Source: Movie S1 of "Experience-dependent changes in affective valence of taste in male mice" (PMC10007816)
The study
The authors test how prolonged exposure to umami or bitter solutions affects taste preference in mice, and examine activity in the central amygdala (CeA) and other taste-related brain regions with calcium imaging and Fos in situ hybridization.

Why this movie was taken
It is a representative recording of CeA responses to tastants in an adult male Prkcd-cre mouse not given prolonged taste exposure. Left: simultaneous behavioural video of the head-fixed mouse on a running disc wheel, carrying a miniature microscope. Right: fluorescence of Cre-dependent GCaMP6f (calcium indicator, brighter when calcium rises) in Prkcd-positive neurons, seen through a 0.6 mm GRIN lens over the right CeA. The label above the behavioural video names the solution (e.g. Water, Umami); its text colour reverses when the solution is delivered. In the experiment, 100 µL of bitter (quinine), sweet (sucrose) or umami solution was given orally, alternating with water, at 2-min intervals. Images were acquired at 20 frames per s; playback is 2× speed. No clock or scale bar is visible in the supplied frames.

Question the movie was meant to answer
Does the fluorescence of Prkcd-positive CeA neurons change around delivery of each solution, and if so, in which cells and when?

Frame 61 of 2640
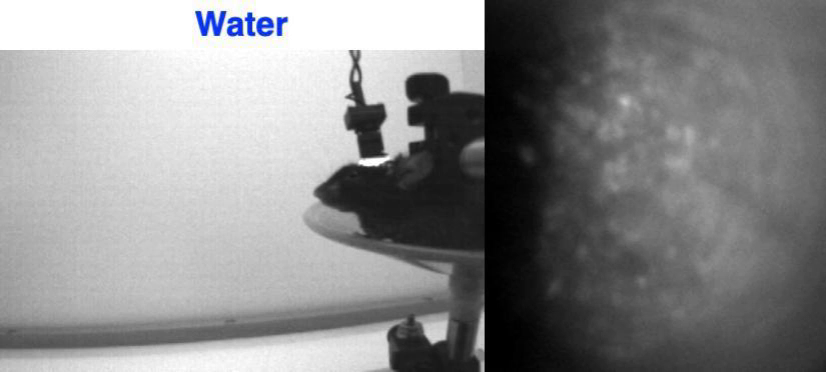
The cells filmed here are Prkcd-positive neurons of the right CeA, in an awake, head-fixed mouse free to run on a disc. From other work, most are GABAergic cells of the lateral and capsular CeA. Taste reaches them indirectly: taste cells signal through cranial nerves to the brainstem, and parabrachial and insular inputs carry quality, value and visceral information on to the amygdala. Prkcd neurons in turn inhibit neighbouring CeA cells and downstream targets, and have been linked to aversion and suppression of feeding. When they fire, calcium enters through voltage-gated channels and GCaMP6f brightens, decaying over hundreds of milliseconds, so it reports bursts better than single spikes. Alternating tastants with water tests whether cells respond to taste itself or to fluid, touch and licking, which water shares.

Now the mouse is on the disc in the water epoch, with no spout or pipette visible at its mouth and the label apparently not yet reversed, so this is probably the pre-delivery baseline. A cluster of somata stands out above diffuse light from neuropil and out-of-focus cells, with a few brightest. One frame cannot show whether those are firing or simply hold more indicator or lie nearer focus; later frames must show change within the same cells.

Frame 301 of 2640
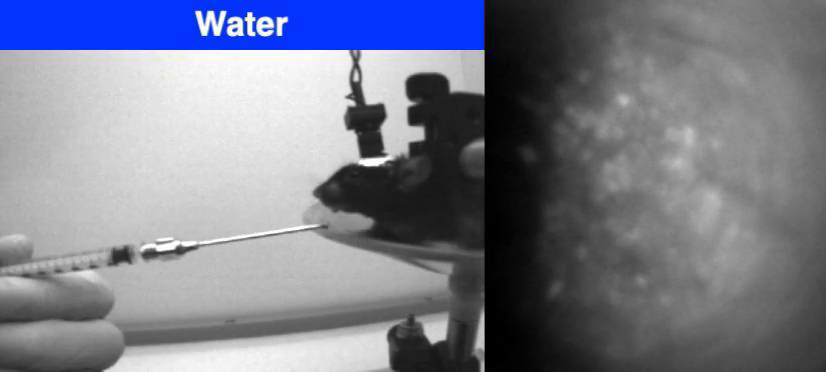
A local group of Prkcd neurons becomes modestly more active around water delivery, while most of the population holds near baseline. By the current frame GCaMP6f in a diffuse patch beside the central somata is about 30% above rest, against about 10% for the field as a whole, and the cluster next to it is slightly brighter. The brightest soma of the baseline stays level or dims a little. This selectivity argues against a uniform change in illumination, though slight defocus could contribute.

The order matters: the patch rises by about 20% once the needle is at the mouth, before the label reverses, partly relaxes while the needle stays, and rises again after the plunger has moved forward. Shortly before the water is expelled, a small soma at one edge of the population also fires briefly, by about 20%. Water taste alone therefore cannot explain the first activity. Touch at the mouth, arousal or anticipation probably drives these cells, perhaps through parabrachial or thalamic inputs, with fluid and swallowing possibly adding later. The response to water sets the comparison: a tastant-specific signal must exceed it or recruit other cells.

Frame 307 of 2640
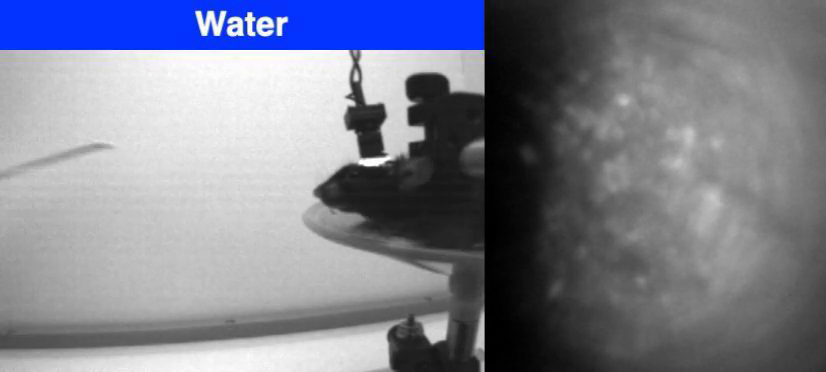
The Prkcd neurons recruited around water delivery stay active as the needle leaves the mouth. GCaMP6f remains bright in the cluster beside the central somata, and the neighbouring diffuse patch looks slightly brighter. A small soma just beyond the cluster also stands out a little more, while the brightest baseline soma barely changes. These differences are small, and a slight focus shift on withdrawal could contribute.

The needle and hand are gone from the mouth within these few frames, so the interval is probably too short for calcium to fall even if firing had stopped. The persistent signal therefore does not show that the cells keep firing without touch. If the extra brightening is real, water still in the mouth, swallowing or the withdrawal itself could be driving it. Whether the patch fades over the next seconds will help separate a brief response to the delivery from sustained activity.

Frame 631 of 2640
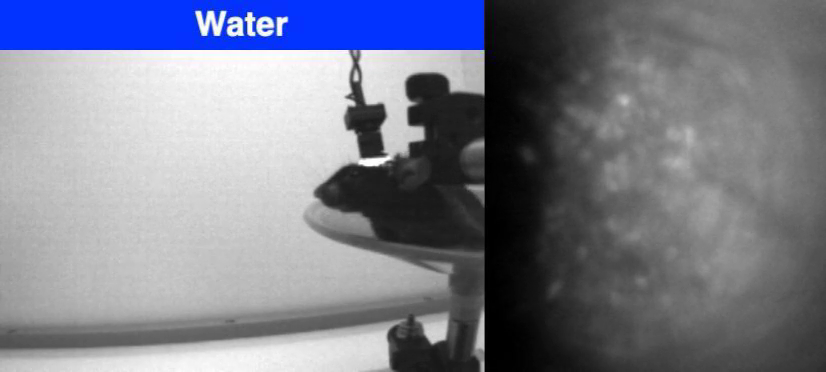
The Prkcd neurons follow water delivery with brief bursts in different cells, not one shared sustained response. With the needle gone, the diffuse patch beside the central somata drops from nearly 40% above rest to about 10% within some 3 s (at one 20-Hz acquisition per movie frame), consistent with calcium being cleared once firing falls.

As the patch fades, a small soma across the population from it brightens by nearly 40%, together with a few somata along one edge of the group, including the one that fired before delivery. The same small soma fires again about 4 s later, and other edge somata burst around then, each fading over a second or two. The mouse moves its head around the first volley but is almost motionless during the second, so body movement is not required. Swallowing, lingering fluid or spontaneous firing remain possible.

Later the patch and the surrounding haze brighten together by about 10% as the mouse hunches on the disc, and have not faded by now. Movement or arousal may drive this broad input, making the patch a poor candidate for a purely water-evoked signal; a slight focus shift remains possible.

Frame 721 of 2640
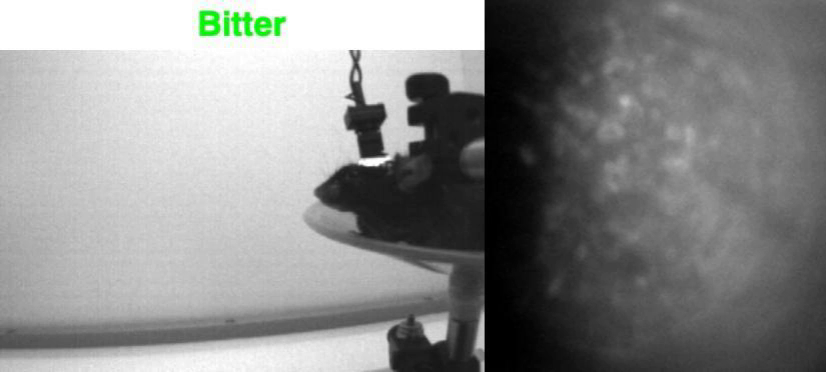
The Prkcd neurons are probably in a fresh pre-delivery baseline for the bitter trial: no needle is at the mouth and the label has not reversed. Just before the cut, about 20 s after the water label reversed, the small soma that burst twice after water fired again, with one cell among the central somata. The recording is cut between trials, so the quieter field and dimmer patch now are a new resting level, not a decay that can be timed.

The same constellation of somata persists, including the isolated cell at the edge, so the trials can be compared cell by cell. Several somata now look crisper, and one near the brightest cell forms a ring, as expected when GCaMP6f fills the cytoplasm but is largely excluded from the nucleus. Less neuropil haze or a small focus change could explain that, so it is not evidence of firing.

Quinine cannot have acted yet in this trial. In other work, bitter and other aversive stimuli activate many Prkcd neurons; a bitter-specific response here should outlast or exceed the activity seen around touch, fluid and movement with water.

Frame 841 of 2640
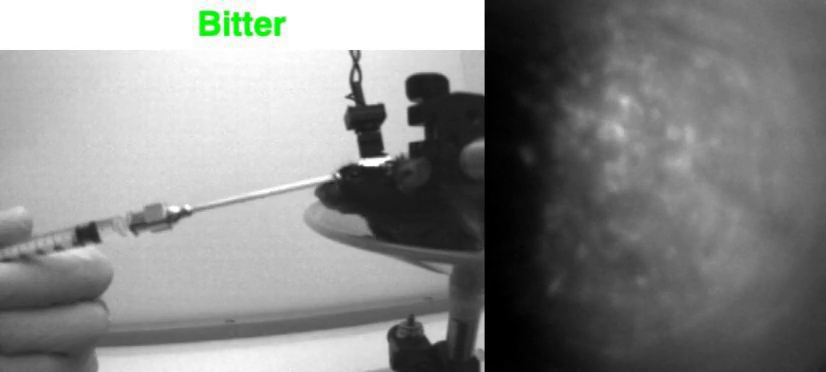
A local group of Prkcd neurons fires as the syringe approaches, before it touches the mouse. GCaMP6f begins to rise in the ring-shaped cell and its neighbours when no needle is yet in view. It peaks at roughly 50% above rest while the needle is still short of the face, and is already falling by now as the needle meets the upper face. The mouse is still during the rise and moves only when the needle arrives, so neither touch, quinine nor its own movement can have started it.

An unseen hand or sound, anticipation or a spontaneous burst could be the trigger. The rise is confined to a few neighbouring somata and the light between them; the paired somata and the isolated edge cell barely change. This is not the patch that rose before water, which lies on the other side of the central somata and stays near rest here. The two trials therefore do not repeat one response.

The ring's darker centre fills in while the tissue hardly shifts, which fits calcium rising in somata and in processes above and below. Activity after delivery must be judged against this pre-taste burst.

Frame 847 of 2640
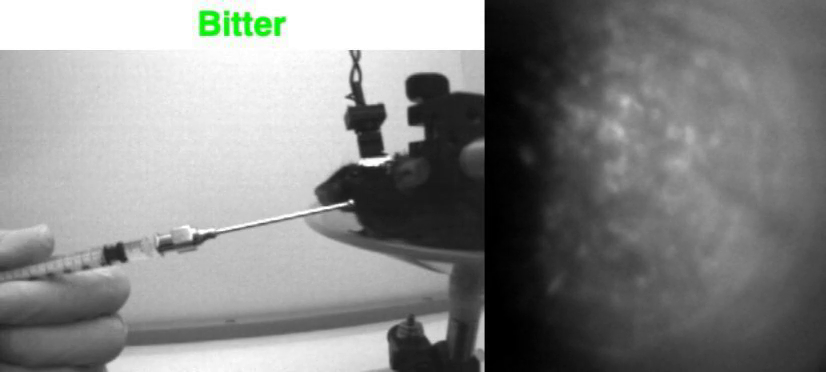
The Prkcd neurons that fired during the approach are falling back as the needle moves from the upper face to beside the mouth. GCaMP6f in the group around the ring-shaped cell has dropped to about half its peak within roughly 0.8 s (at one 20-Hz acquisition per movie frame), as expected when calcium is cleared after a burst. No new cell clearly joins yet.

The somata look more separate because the haze between them is clearing with the same signal. The tissue has hardly shifted sideways, so calcium decay explains this better than the brain moving back into focus, although a slight axial shift cannot be excluded.

Quinine has probably still not been delivered: the stopper has not visibly advanced in the barrel and the label has not reversed. The burst is therefore ending while the needle makes contact, which is the opposite of what a touch-driven response would do. This remains a pre-taste state.

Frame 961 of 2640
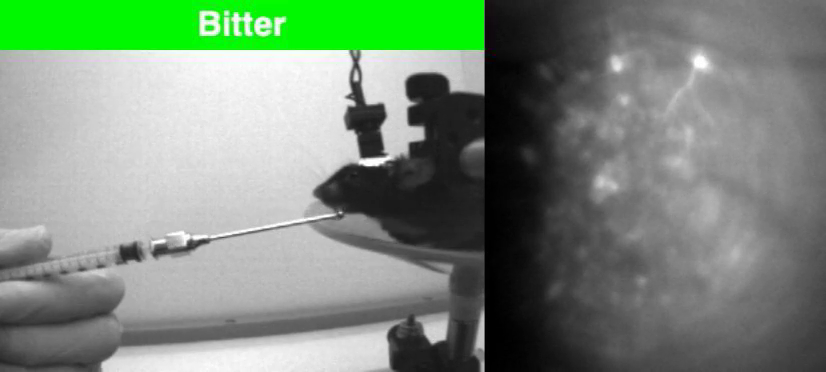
Quinine delivery is followed by strong firing in a few Prkcd neurons. Earlier, as the needle settles at the mouth, other cells respond: a small soma near the paired somata flashes by about 50%, the patch and field brighten by some 10-15%, and most of this fades with the needle in place. A cluster on the side of the central somata away from the patch then begins to creep up, still before delivery.

The label reverses just before the stopper moves. About half a second later (at one 20-Hz acquisition per movie frame) a neuron at the edge of the group lights up together with its thin branching processes, reaching some 70-90%. By now a second soma and the cluster have joined at about 85%, so recruitment is staggered. Signal in soma and processes suggests a burst that opens calcium channels in the dendrites too. The paired somata and isolated edge cell barely change beyond the haze, so a focus shift is an unlikely cause.

The second soma and cluster also rose with water, but far less; the edge neuron had no response of this size there. Bitter taste, probably relayed through parabrachial or insular inputs, may be strengthening activity shared with fluid delivery. One trial cannot exclude mouth movements.

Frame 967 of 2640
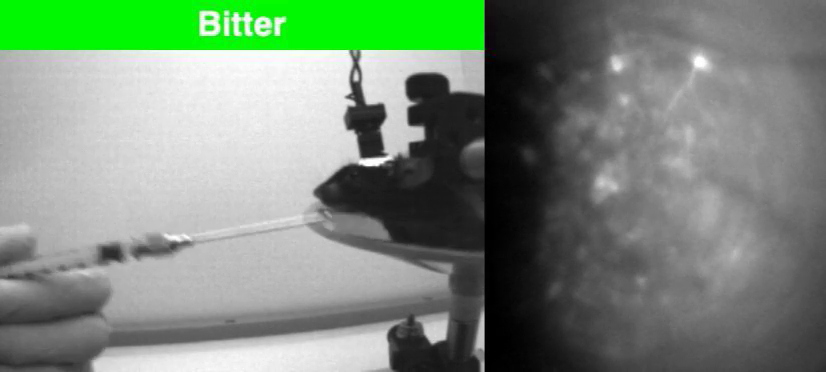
The Prkcd neurons recruited around quinine delivery stay active, or at least keep their calcium raised, as the needle starts to leave the mouth. The edge neuron, the second soma near it and the cluster on the far side of the central somata all remain bright, and no new cell clearly joins. The edge neuron's thin processes look slightly fainter while its soma holds. Thin dendrites can clear calcium faster than a soma, but so small a difference could equally be noise or a slight focus shift.

These cells were already bright while the needle was steady at the mouth, so its withdrawal cannot have started their response. Quinine, fluid and mouth movements remain candidates.

So few frames pass that GCaMP6f need not have decayed even if firing had stopped. Activity lasting well after the needle is gone would favour lingering bitter taste over touch.

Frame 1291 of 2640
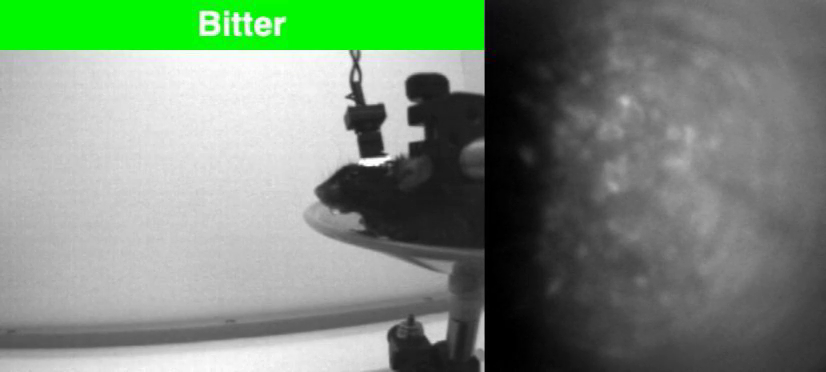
The Prkcd neurons recruited around quinine first surge again as the needle clears the mouth, then fall silent one by one. Within about half a second of withdrawal the second soma and cluster reach about twice their resting light, and a broad haze lifts nearly the whole field by about a quarter for a moment, so many cells or processes probably join briefly. If each movie frame is one 20-Hz acquisition, the edge neuron holds a plateau for some 3 s after the needle has gone, several GCaMP6f decay times. It must have kept firing, which favours lingering bitter taste, swallowing or mouth movements over touch. It sinks as the mouse hunches, fires once more weakly, then nears background.

Later bursts come from other cells. A few small somata at the far margin flash together for less than a second. Then the small soma that fired repeatedly after water lights up by about 75% and decays over a couple of seconds. Its return after both solutions points to fluid, swallowing or arousal rather than bitterness.

The cluster has fallen to within about 10% of rest, so most of its light was activity. The isolated edge cell and paired somata remain in place, which argues against focus loss.

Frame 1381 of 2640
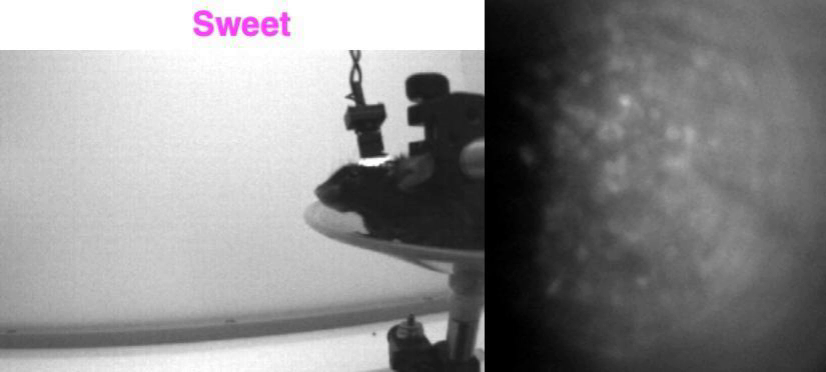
The Prkcd neurons are in a new resting state, probably the baseline before sucrose: no needle is at the mouth and the label has not reversed. Little changed in the last moments of the bitter trial, and the recording is then cut, so the drop in GCaMP6f across the cut cannot be timed as a decay.

The cluster beside the central somata and the pair to one side are now somewhat dimmer, while the brightest soma and the isolated edge cell keep their places. The neurons that lit up after quinine, including the one with visible processes, show no obvious carry-over. Lower activity, slight bleaching or a small focus shift could all explain the modest dimming.

Sucrose shares fluid, touch and mouth movements with quinine but has opposite value. If the quinine-recruited neurons stay quiet, bitter taste or aversion becomes the likelier drive; if they fire again, a general response to delivery does.

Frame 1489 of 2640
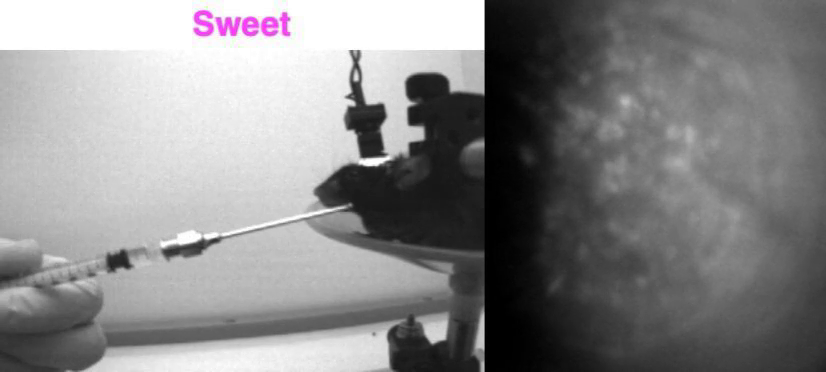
The edge neuron that fired strongly after quinine bursts again in the sucrose baseline, with no needle in view and the mouse still. Its soma brightens by about a third with the same branching process and fades within about a second (at one 20-Hz acquisition per movie frame). The matching position and shape identify it as the same cell. Neither taste, touch nor visible movement can have driven this burst. It may be spontaneous, or a response to something outside the camera's view.

The rest of the population stays nearly level, even once the needle is in view but short of the face. With the needle now at the mouth and the label unreversed, GCaMP6f shows only a small, local rise in the patch beside the central somata and a few scattered spots. The isolated edge cell hardly changes, and the tissue has barely shifted.

A rise with needle contact has now occurred before all three solutions, which fits touch or arousal shared by every delivery. Unlike before quinine, the group around the ring-shaped cell does not fire on approach, so the sight of the needle does not reliably drive it. Sucrose itself is still untested.

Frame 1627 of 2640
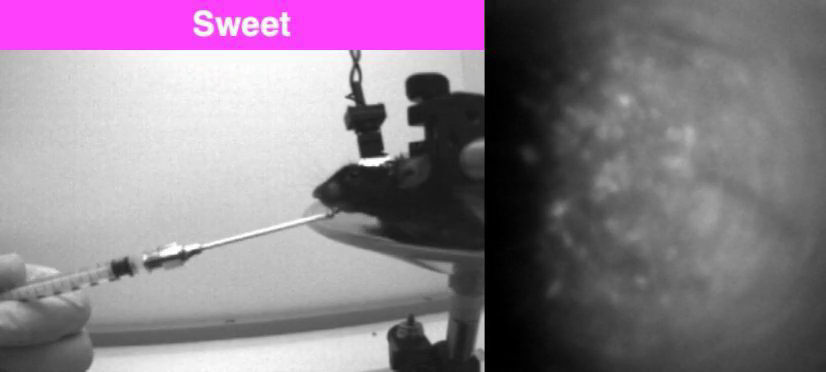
The edge neuron that fired after quinine bursts strongly before sucrose is pushed out. Its soma and the same long branching process light up together, to about 75% above rest, while the needle is at the mouth, the stopper has not advanced and the label is unreversed. It then decays and is nearly gone soon after the label reverses. Expelled sucrose cannot have triggered it, and the cell also fires without a needle, so it is not a bitter-specific neuron. A small soma near the paired somata, which flashed at needle contact before quinine, flashes again just after it. Touch, mouth or body movement and arousal are likelier drives.

Around delivery other cells take over. The second soma recruited with quinine is already stirring before the stopper moves and brightens further at delivery, and the cluster on the far side of the central somata follows. Both reach well under half of their quinine peaks. By now two small somata at the far margin have flashed to about 80%, with a drop hanging below the mouth; the patch is only modestly raised. Sucrose, fluid or swallowing could drive these, but shared cells with graded strength fit delivery better than a private sweet response.

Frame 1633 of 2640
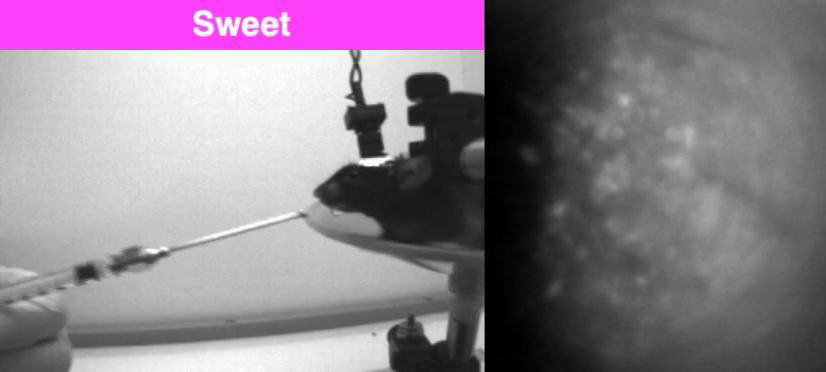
The far-margin Prkcd neurons that flashed during sucrose delivery are already falling as the needle leaves the mouth. One of the two loses about half of its GCaMP6f rise within a few frames and the other about a quarter, so theirs was a brief burst and not a sustained sucrose response. The cluster on the far side of the central somata sags slightly, the diffuse patch holds, and no new cell clearly joins. The edge neuron that fired before delivery remains dark, so neither the expelled sucrose nor the first moments of withdrawal have re-excited it.

The mouse keeps its posture while the syringe draws back, and the brightest soma and isolated edge cell stay in place.

If each movie frame is one 20-Hz acquisition, only about 0.3 s has passed. The decline began with the needle barely moving away, so loss of touch need not explain it. Slower signals such as the patch have had too little time to clear, and sucrose, swallowing and contact remain unseparated for them. The next seconds without the needle are the better test.

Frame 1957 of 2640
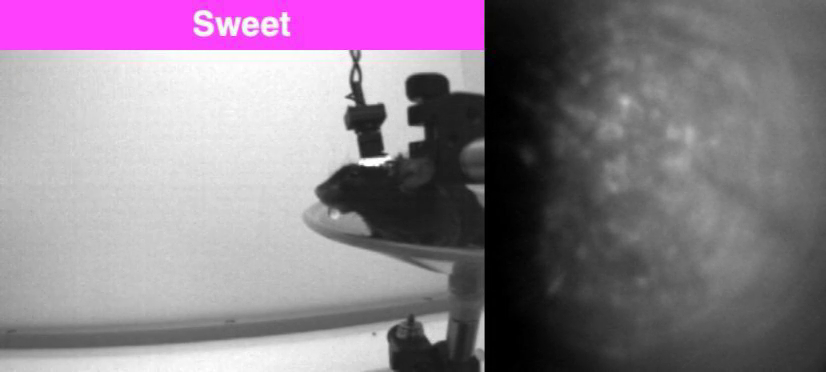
The small Prkcd neuron that burst after water and quinine becomes strongly active once the needle has gone. Its soma, just beyond the central somata, roughly doubles in brightness and fires in at least four successive bursts over about 9 s (at one 20-Hz acquisition per movie frame), each decaying before the next, then sinks into the background. Its strongest early burst coincides with the mouse hunching, but later ones occur while the mouse is almost still, so movement is not required. A drop still hangs below the mouth; lingering fluid or taste and swallowing could drive the cell, but continuing needle contact cannot. Its return after all three solutions argues against a sweet- or bitter-specific role.

A central soma also flashes once, nearly doubling, while the mouse is still moving its limbs. The far-margin somata that flashed during delivery have meanwhile faded.

Later the group around the ring-shaped cell, which fired as the quinine syringe approached, brightens two or three times with no needle in view and little movement. Its earlier burst therefore cannot be assigned to the approach with confidence. The brightest soma and isolated edge cell remain in place, arguing against focus loss.

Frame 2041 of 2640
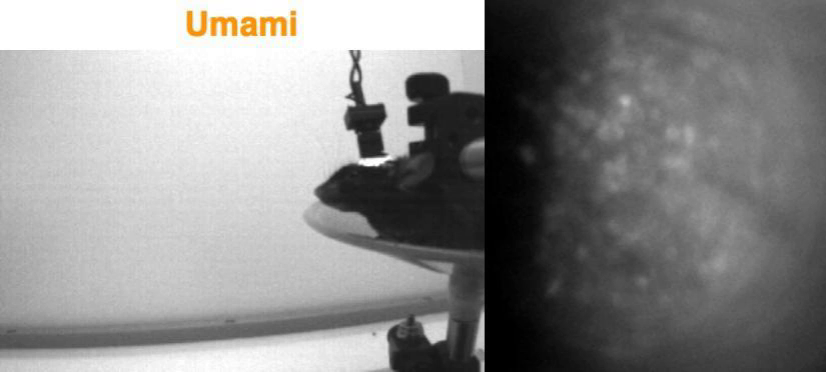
The Prkcd neurons are in another resting state, probably the baseline before umami: no needle is at the mouth and the label has not reversed. The sucrose trial ended without a clear new event, and the recording is then cut, so differences across it cannot be timed as rises or decays.

The brightest soma, the paired somata and the isolated edge cell persist, so cells can still be compared across trials. A few small somata on the far side of the population look slightly brighter or crisper, while the haze around the central group is lower. That could be spontaneous firing, but a small focus shift or less neuropil activity would also fit. No neuron shows the intense soma-and-process signal seen earlier.

In other work, umami is appetitive to mice, as sucrose is, and shares part of its receptor (T1R3). Cells recruited by both could signal palatability, but only if they exceed the touch-linked rise common to every trial.

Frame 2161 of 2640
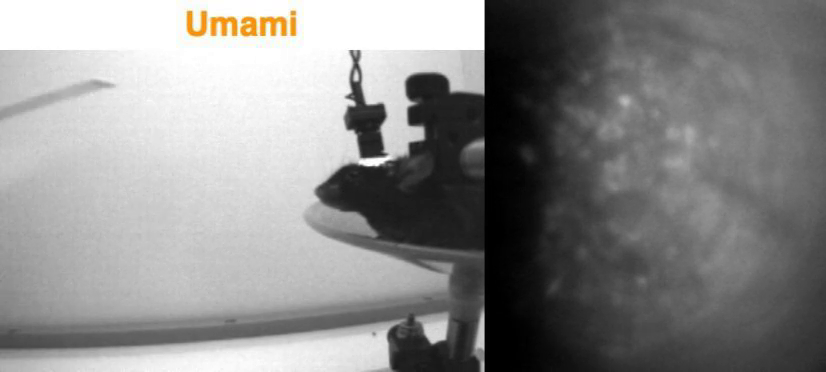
The Prkcd neurons stay at rest through the umami baseline, with no cell firing strongly enough to stand out. The mouse sits still and GCaMP6f remains nearly level in the brightest soma, the paired somata and the isolated edge cell. A few small somata on the far side look slightly dimmer or softer by now, which suggests that their crispness at the start of the trial was minor fluctuation or focus rather than a lasting change in activity.

What is probably the delivery syringe has just come into view, still well short of the face, and no group of cells clearly brightens with it. The group around the ring-shaped cell, which fired as the quinine syringe approached, is so far at rest, as it was before sucrose, though the mouse may not have noticed the syringe and calcium has had little time to rise.

This quiet stretch, about 6 s if each movie frame is one acquisition, gives a usable reference: the coming contact can be judged against it before umami is tasted.

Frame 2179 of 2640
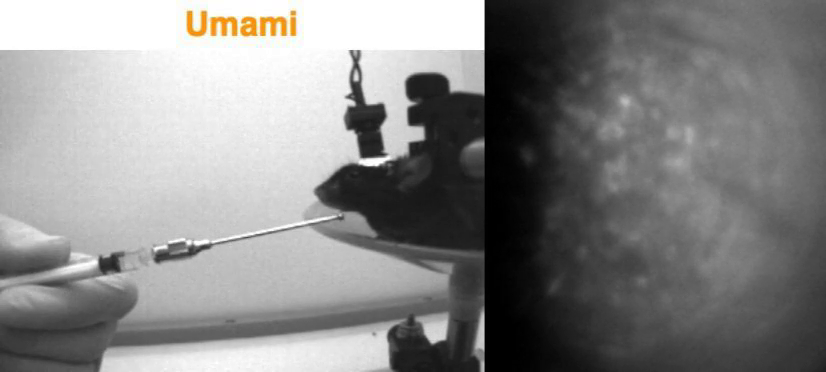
A small group of Prkcd neurons fires briefly as the needle swings toward the face, before it settles beside the lower jaw. GCaMP6f in the ring-shaped cell and its neighbours rises by about 15%, well above its baseline fluctuation, when the needle is near the snout but not on it, and is already decaying. This is the group that fired more strongly as the quinine syringe approached. Two approaches with such a burst make anticipation, sight or arousal more plausible. The sucrose approach had none, and the same cells also fired with no needle present, so the link is not firm.

The rest of the population stays near rest: the brightest soma, the paired somata and the isolated edge cell barely change, and the patch beside the central somata has not risen.

Umami has probably not been tasted: the label is unreversed and the stopper has not advanced. The tip may not be pressing on the mouth yet. If the patch rises only with firmer contact, touch becomes a likelier drive for it than the needle's arrival close to the face.

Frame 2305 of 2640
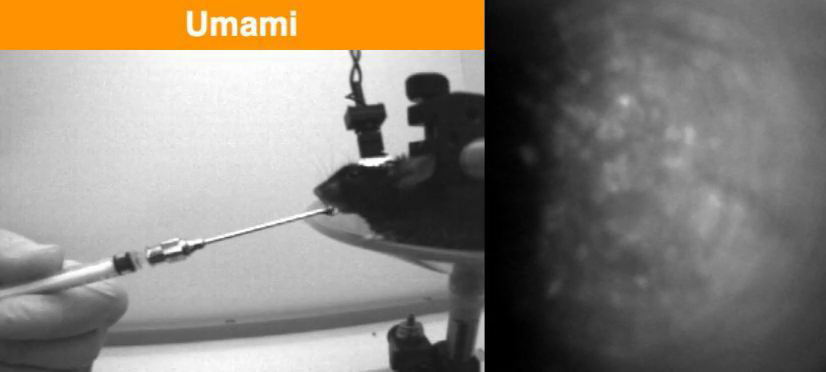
A local group of Prkcd neurons responds as the needle reaches the mouth, then again in two waves after umami is pushed out. The diffuse patch beside the central somata brightens by nearly 20% on contact, before the label reverses, and falls back while the needle stays in place, so continued touch alone does not sustain it. The drive may be contact onset or a short-lived arousal.

The stopper then advances and a drop hangs below the mouth. Within about a second and a half (at one 20-Hz acquisition per movie frame) the patch reaches almost 30%, sags by more than half, and is rising again by now, with a small soma-like spot standing out in it. The needle tip now hides where the drop hung, so fluid, licking or swallowing could drive these waves as well as umami taste.

Water produced a similar rise at contact and again after delivery in this patch, so it is not evidence of umami selectivity. The brightest soma, paired somata and isolated edge cell change little. The cells most strongly recruited with quinine, including the edge neuron, stay near rest, and no neuron shows a strong soma-and-process burst.

